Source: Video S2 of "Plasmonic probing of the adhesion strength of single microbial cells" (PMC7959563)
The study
The authors image single cells of the bacterium Sphingomonas wittichii RW1 at gold-coated coverslips carrying self-assembled monolayers (-NH2, -COOH, -CH3 or -OH ends) in KCl solution (0.5, 5 or 50 mM). They use each cell's vertical fluctuations to measure its binding to the surface.

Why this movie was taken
It gives typical examples of single-cell behaviour, in three rows labelled Stable adhesion, Unstable adhesion and Repulsion. Left: label-free plasmonic image (greyscale), in which a cell scatters the surface plasmon wave and produces an interference pattern; clock in seconds. Middle: plasmonic intensity (blue, arbitrary units) against time. Right: Z-position in nm (red), calculated from intensity, which falls exponentially with distance from the surface (decay length 100 nm). The plots start empty; axis ranges for intensity differ between rows, and the Z axes show about 50-300 nm. Recorded at 106 frames per second; the clock runs from 0.05 to 7.9 s. The surface and salt used for each row, and the scale bar length, are not stated for the movie (2 µm in the related figure).

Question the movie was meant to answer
How do the image, intensity and vertical position of a single cell behave over time in each of the three categories?

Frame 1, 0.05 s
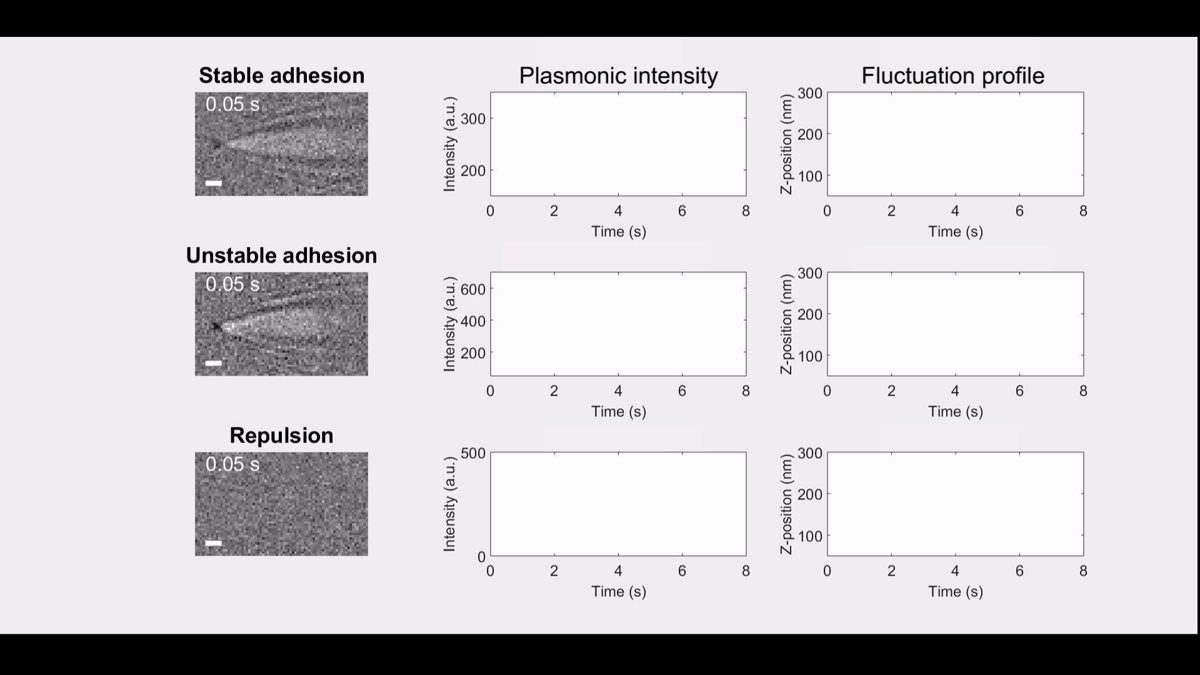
Each row follows one Sphingomonas wittichii RW1 cell, a Gram-negative bacterium whose lipid- and protein-rich outer envelope meets a gold surface coated with a chemical monolayer. Van der Waals attraction, electrostatic forces between the envelope and the end groups (screened by the KCl ions), hydrophobic contacts and polymers projecting from the cell together set how closely the envelope is held. Thermal motion constantly jostles the cell against these bonds, so a stiffly bound cell should move little in height and a weakly bound one more. Because the plasmon field fades over about 100 nm, a cell's scattering reports its height, and the experiment is about to use those fluctuations to probe binding strength.

At this moment the cells labelled stable and unstable both already lie within the plasmon field, each scattering the surface wave into a sharp-tipped, flaring fringe pattern. The two patterns stand out from the noise about equally, so a single instant does not reveal which cell is bound more strongly; cell size or optical differences also affect brightness. In the repulsion row no pattern rises above noise: any cell there is probably held too far away to scatter detectably, or is simply not in view yet. The traces are still empty, so the cells' vertical motion cannot yet be compared.

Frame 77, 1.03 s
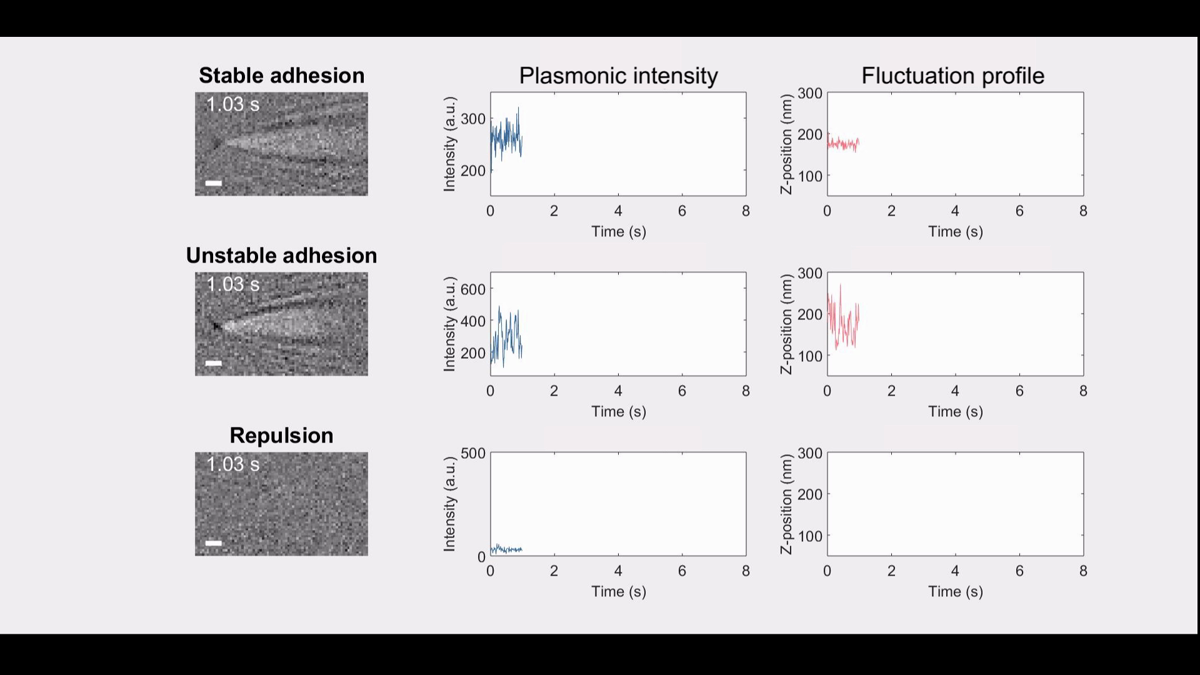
The two adhering cells now separate by how tightly their attachments restrain thermal motion, not by how close they sit. The stable cell stays near 175 nm, straying only about 10-20 nm, and part of that jitter is probably camera noise. The unstable cell sits at a similar average height but swings between roughly 115 and 270 nm. It dips toward the gold and rises again within tenths of a second, brightening (near 0.37 and 0.84 s) and dimming as it crosses the decaying field.

The tip of its pattern stays in place, so the unstable cell is moving mainly up and down and has not drifted away. It is probably held by a few compliant links, such as envelope polymers, or in a shallow energy well; bonds breaking and re-forming could also contribute. The stable cell probably has more or stiffer contacts.

In the repulsion row, intensity stays low, near 30, with no pattern and no plotted height, so no cell has come detectably close.

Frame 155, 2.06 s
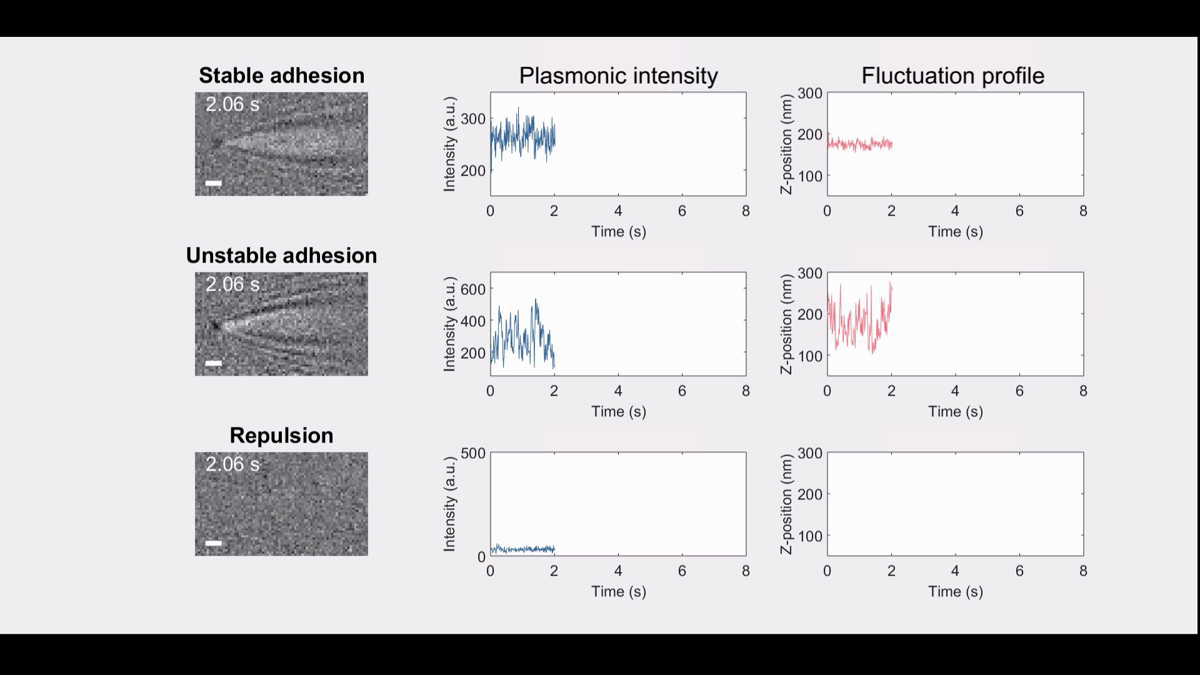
The unstable cell keeps exploring a loose, roughly fixed range of heights without breaking free. Around 1.4-1.55 s it is drawn to about 105 nm, its closest approach so far, and its scattering peaks near 540. It then retreats unevenly over about half a second to roughly 275 nm, dimming to about 100. The pattern's tip holds its place, so this is not lateral escape. The cell did not stay at its closest approach, so that contact evidently formed no lasting stiff bond. Swings over tenths of a second fit Brownian motion slowed by fluid drag near a wall, probably within a shallow well or on slack polymer tethers.

The stable cell remains near 175 nm with no drift. In a spring-like attachment, stiffness scales with the inverse square of thermal amplitude, so its roughly fivefold smaller jitter would mean a bond tens of times stiffer. This is only a rough guess.

The repulsion row is unchanged: still no cell detectably within the field.

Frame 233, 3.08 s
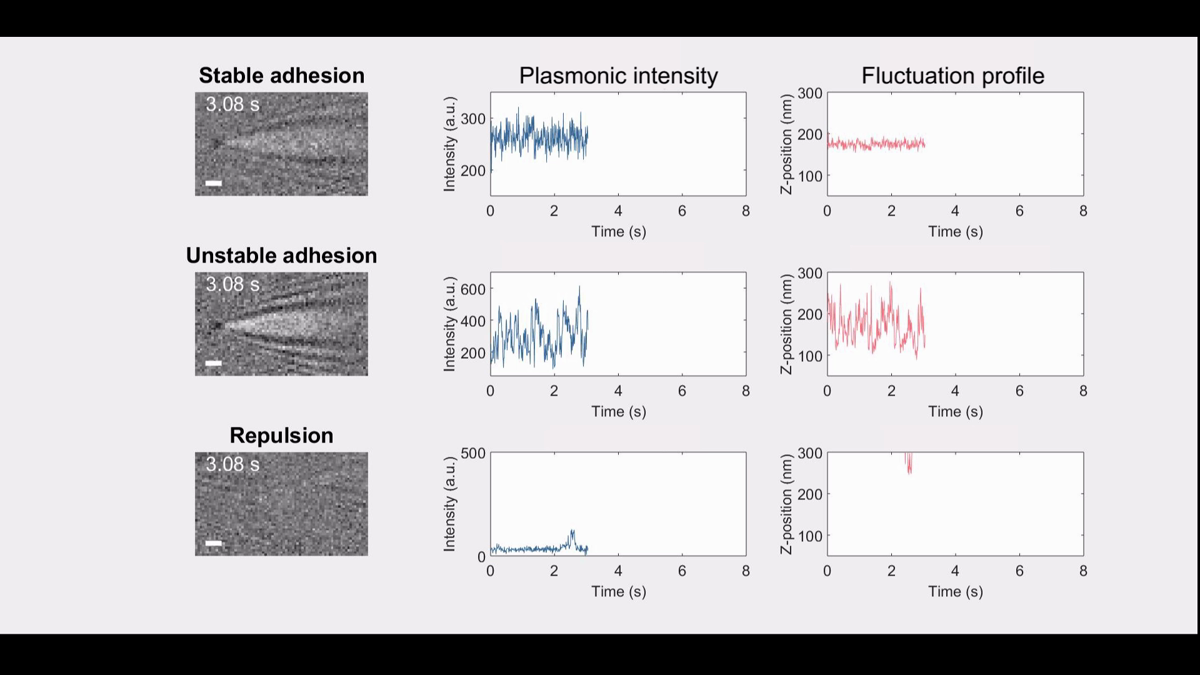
A bacterium in the repulsion row now makes its first detectable approach to the gold, and it does not stay. Intensity climbs from about 30 to 120 at roughly 2.4-2.6 s, placing the cell briefly near 250 nm, and a faint fringe pattern surfaces from the noise at 2.57-2.67 s before the signal falls back to baseline by about 2.8 s. Over those images its tip seems to slide sideways by nearly 1 µm (if the bar is 2 µm), close to the limit for so faint a pattern, so this cell is probably loose in the plane as well. Double-layer repulsion reaches only tens of nanometres even in 0.5 mM KCl, so if 250 nm is close to the true gap, this retreat could be simple diffusion. Longer polymers pushing back are also possible, as is swimming, since RW1 carries and expresses flagellar genes (PMC4911050); one visit cannot show a barrier.

The unstable cell dips to about 90 nm near 2.8 s, a new closest approach, yet rebounds to about 260 nm within roughly 0.2 s before descending again. Even this closer contact formed no lasting stiff bond, while its unmoved pattern tip supports a loose hold. The stable cell still shows no drift from 175 nm.

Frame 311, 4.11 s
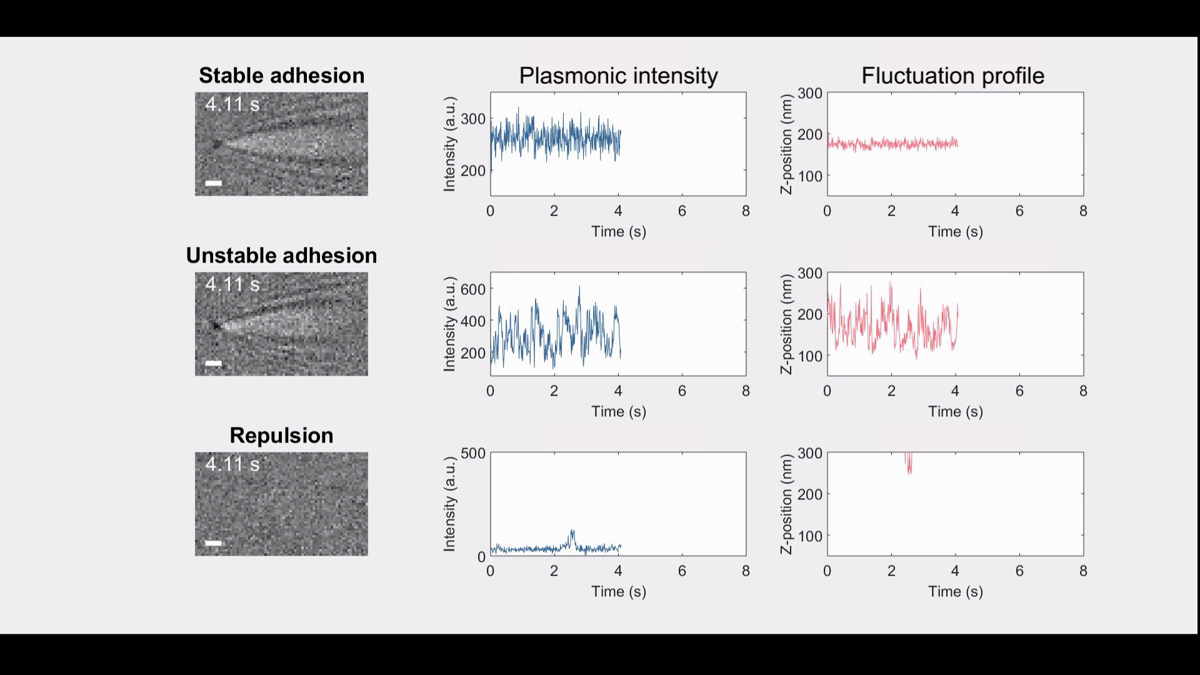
The unstable cell is still held, though loosely. It dips to about 110 nm near 3.25 s, rises unevenly to about 220 nm by 3.75 s, dips again near 3.95 s, then is back near 225 nm within about 0.2 s, its scattering brightening at each dip. This second lacks the earlier 260-275 nm peaks, but one narrower second is not evidence that the bond is strengthening.

Its confinement is now informative. A free, micrometre-sized cell slowed by the nearby wall would probably diffuse several hundred nanometres in four seconds, and gravity is too weak to hold a bacterium within 200 nm. Some attraction or tether therefore probably pulls it back each time, and the fixed pattern tip agrees.

The repulsion cell does not return: intensity stays near 30, with no pattern or plotted height, so its single visit left no lasting attachment. The stable cell remains near 175 nm with the same small jitter, showing neither loosening nor tightening.

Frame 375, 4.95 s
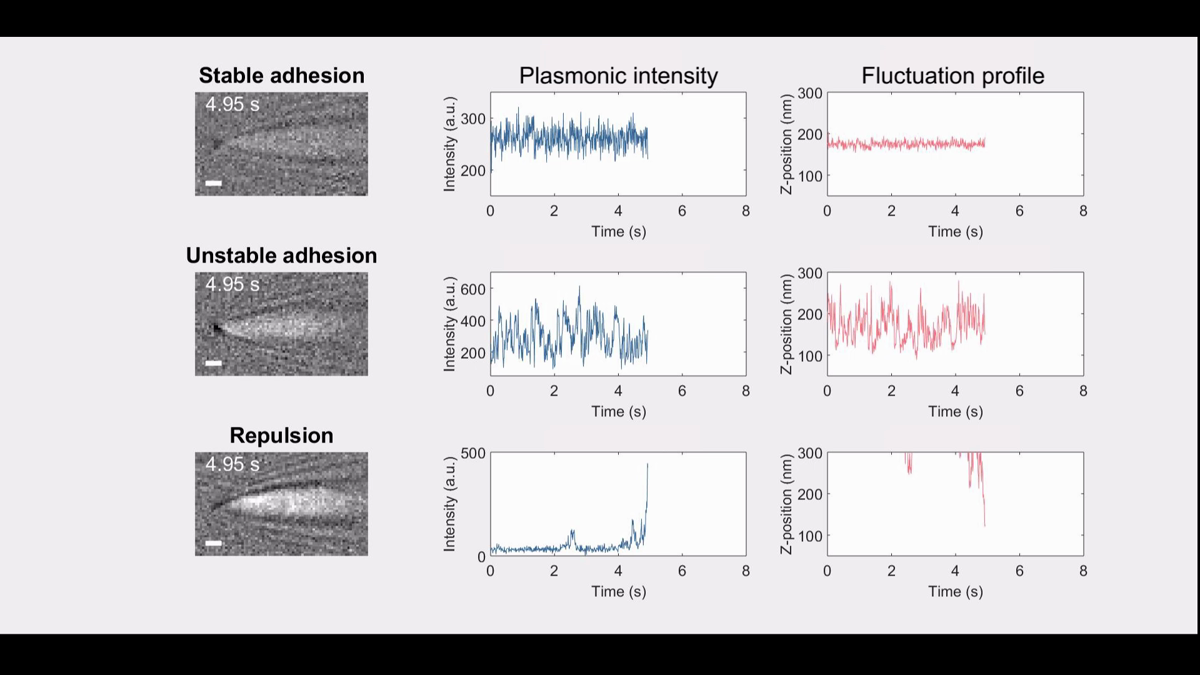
A bacterium in the repulsion row is now plunging toward the gold, much closer than on the first visit. It makes two partial approaches, to about 210 nm near 4.45 s and a similar height near 4.75 s, each followed by retreat, then descends to about 120 nm by 4.95 s as intensity jumps to about 450. After an apparent sideways jump of nearly 1 µm just before 4.54 s, the pattern's tip mostly stays within about 0.3 µm (if the bar is 2 µm) while the fringes go from faint to strong, so one cell is probably making these approaches. The visit at 2.5 s left its tip some 2.5-3 µm away, so that could have been the same cell wandering sideways or a different one. Covering about 160 nm in roughly a tenth of a second is what Brownian motion near a wall would typically give; swimming could also contribute, and the sideways jump looks fast for diffusion alone, unless the cell turned. Closeness is not yet adhesion: the test is whether it stays.

The unstable cell again rises to about 280 nm just after 4.1 s and keeps swinging, so its narrower range in the previous second was not strengthening. Another cell's fringes flash at the edge of its view near 4.5 s while its own tip holds still. The stable cell remains near 175 nm.

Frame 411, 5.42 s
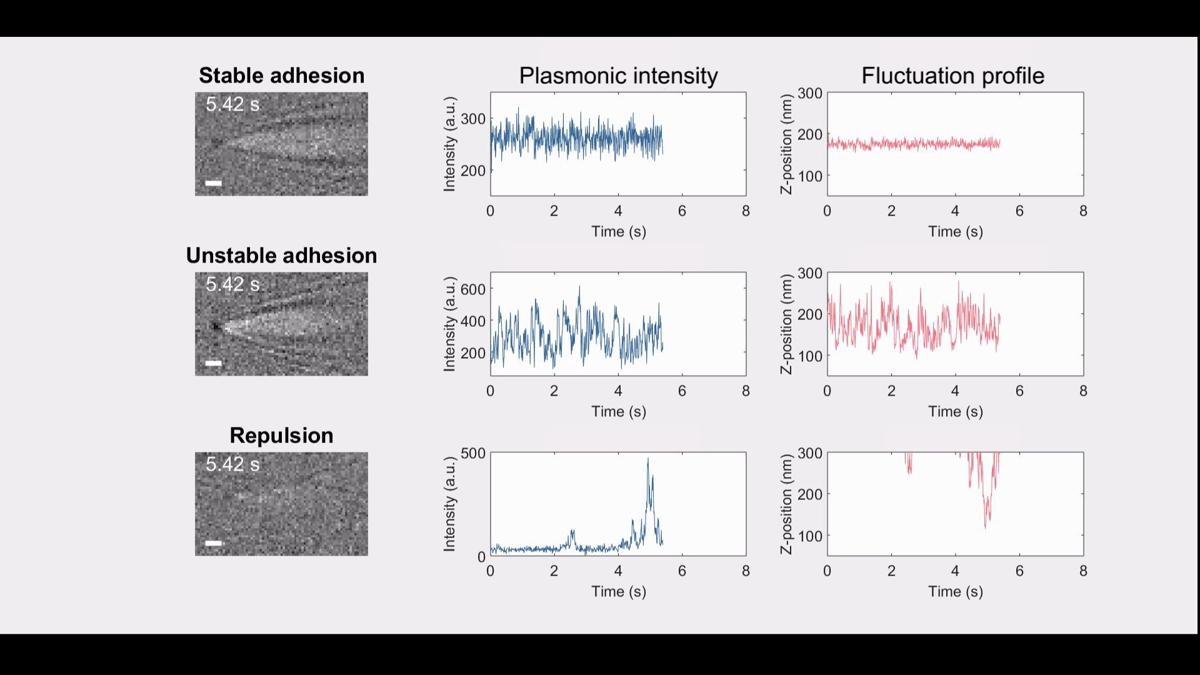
The repulsion bacterium fails the test of staying: it comes close but is not captured. It bottoms out near 115 nm just after 4.95 s, backs off to about 190 nm, dips again to about 135 nm by 5.1 s, then withdraws in steps, with weaker returns to about 210 nm near 5.25 s and about 250 nm near 5.35 s before only a faint trace is left. These repeated dips mean the retreat was not one clean rebound, so Brownian motion, perhaps biased by repulsion, fits better than a single hard bounce. As it withdraws, its pattern's tip also shifts sideways by about 0.5 µm (if the bar is 2 µm), so the cell is probably free in the plane too.

Electrostatic repulsion should be weak at a true gap of 115 nm. Yet the stable cell is held at a calculated 175 nm, so these heights may not be literal gaps, and electrostatic or polymer repulsion remains possible.

The unstable cell keeps swinging, roughly 110-215 nm, and its tip stays within about 0.1 µm, so it is still tethered or trapped; the stable cell is unchanged.

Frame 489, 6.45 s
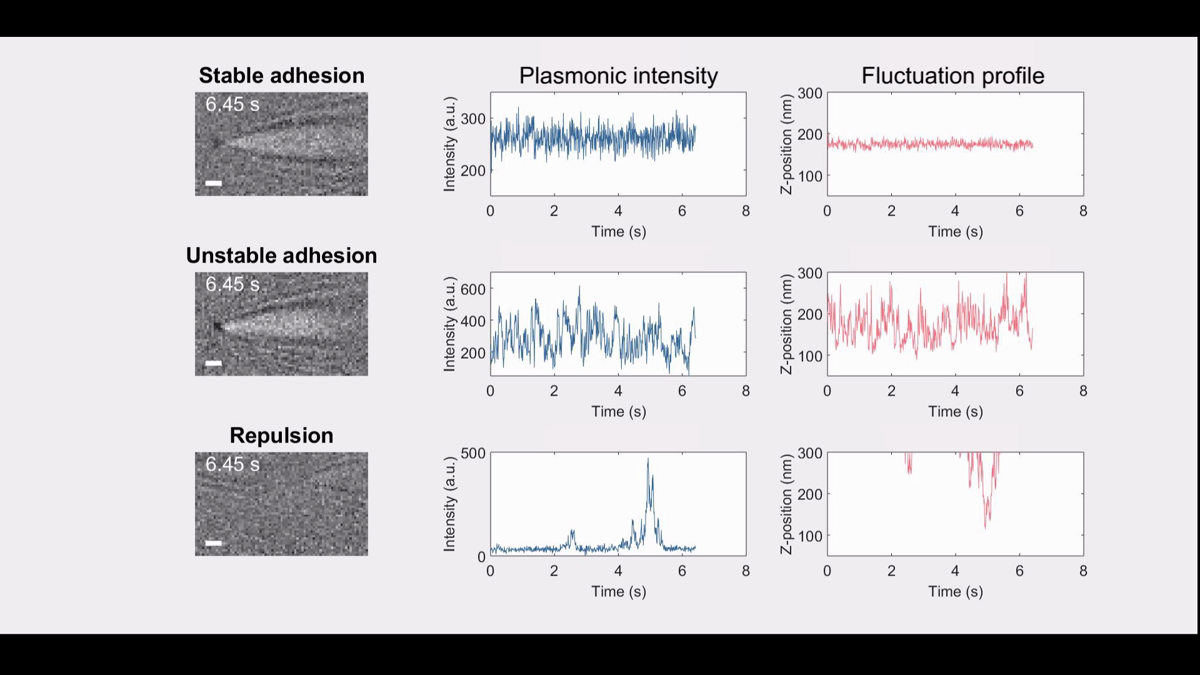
The unstable cell makes its farthest excursions yet but is still recaptured, so its hold is loose rather than lost. It climbs to at least 300 nm, the top of the plotted range, near 5.6 s and again near 6.2 s, its scattering dropping below 100, and after the second climb it falls to about 115 nm within roughly 0.2 s. Its pattern weakens on these excursions but never disappears, and its tip stays in place to within about 0.1 µm. That fits a slack tether or a shallow well that is soft on its outer side. Camera noise inflates calculated heights when the cell is dim, so the exact peaks are uncertain.

The repulsion bacterium has not come back: intensity stays near 30 with no plotted height, so even its 115 nm approach left no lasting attachment. Faint fringes at one edge of its view were already there weakly before either visit, so they probably come from a neighbouring cell and not the departed one. The stable cell remains near 175 nm, its attachment neither loosening nor tightening.

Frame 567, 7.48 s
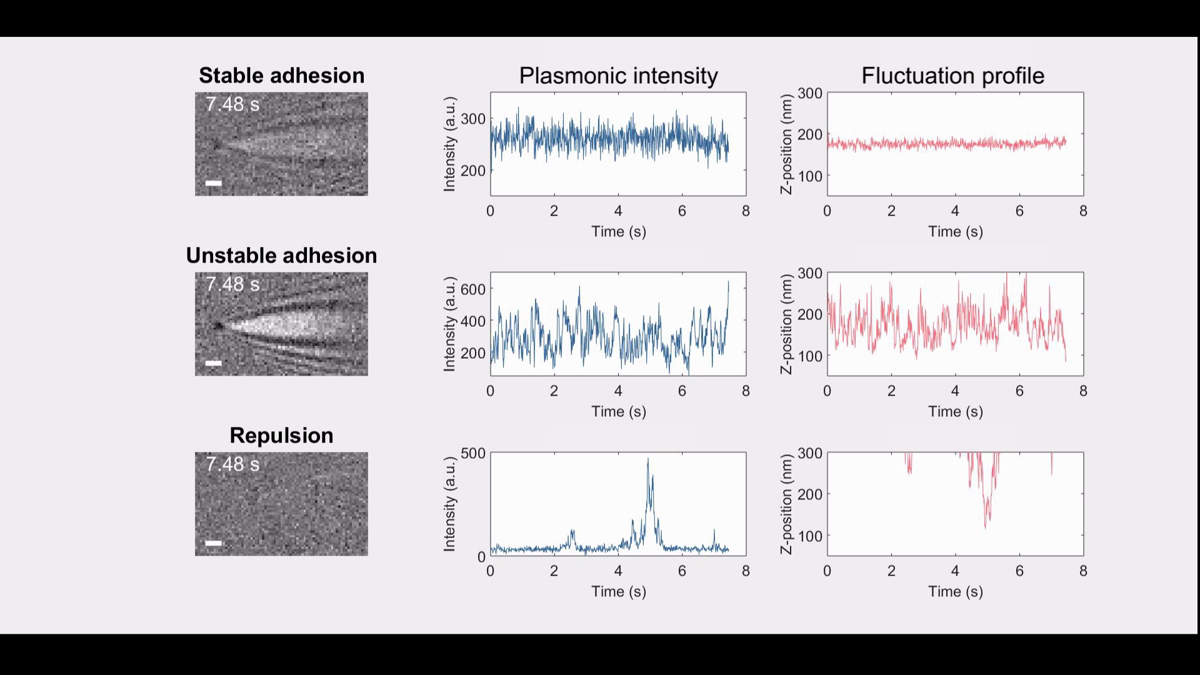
The unstable cell is drawn to its closest approach so far, after again wandering far out. It rises to roughly 265 nm near 6.9 s, then drops to about 85 nm by 7.48 s as its scattering climbs to about 640. That only slightly beats the 90 nm dip near 2.8 s, from which it rebounded, so this probably samples the same loose well or slack tether. Lasting capture would show as continued closeness with smaller swings. Its fixed pattern tip still argues against sideways escape.

In the repulsion row, intensity spikes to about 120 near 7 s, equivalent to about 245 nm, and is gone within about 0.1 s. A faint cell-like fringe pattern appears at that moment, its tip close to where the deepest visit took place, so a cell probably brushed the edge of the field and left, faster than on the first visit. Whether it was the same bacterium cannot be told.

The stable cell stays near 175 nm. Its average height sits about 4 nm higher for about a second, and its pattern shifts sideways by roughly 0.1 µm, but its jitter does not widen. This is probably a slight rocking of the cell or instrument drift and does not show loosening.

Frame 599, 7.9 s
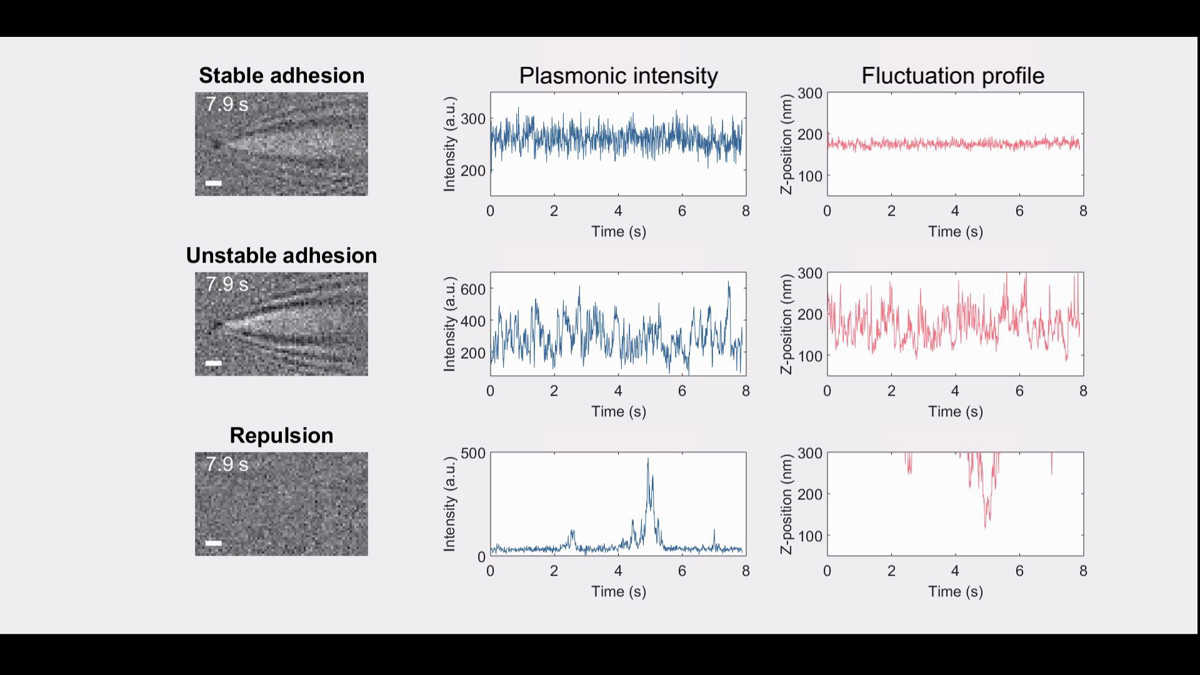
The unstable cell's closest approach again fails to become capture, the test set in the last note. After staying within the strong field until about 7.52 s, the cell pulls away, its scattering falling from about 640 to below 100, and reaches about 290 nm near 7.7 s and 300 nm, the top of the plotted range, near 7.8 s. By 7.9 s its fringes are strengthening again over the same fixed tip, so it is already being drawn back. Spanning almost its whole height range in 0.2-0.3 s fits thermal motion on a slack tether or in a shallow well, with no progressive tightening over eight seconds.

The stable cell ends near 175 nm as it began, so its contacts neither loosened nor matured detectably. The repulsion row stays at baseline: its visits left no attachment, though the movie cannot say whether an energy barrier or simply a lack of attraction is responsible. Across these three single examples, restraint of motion, rather than closeness at any instant, separates firm binding, loose binding and non-binding: the bound cells keep a nearly fixed pattern tip, while patterns in the repulsion row appeared up to about 3 µm apart.

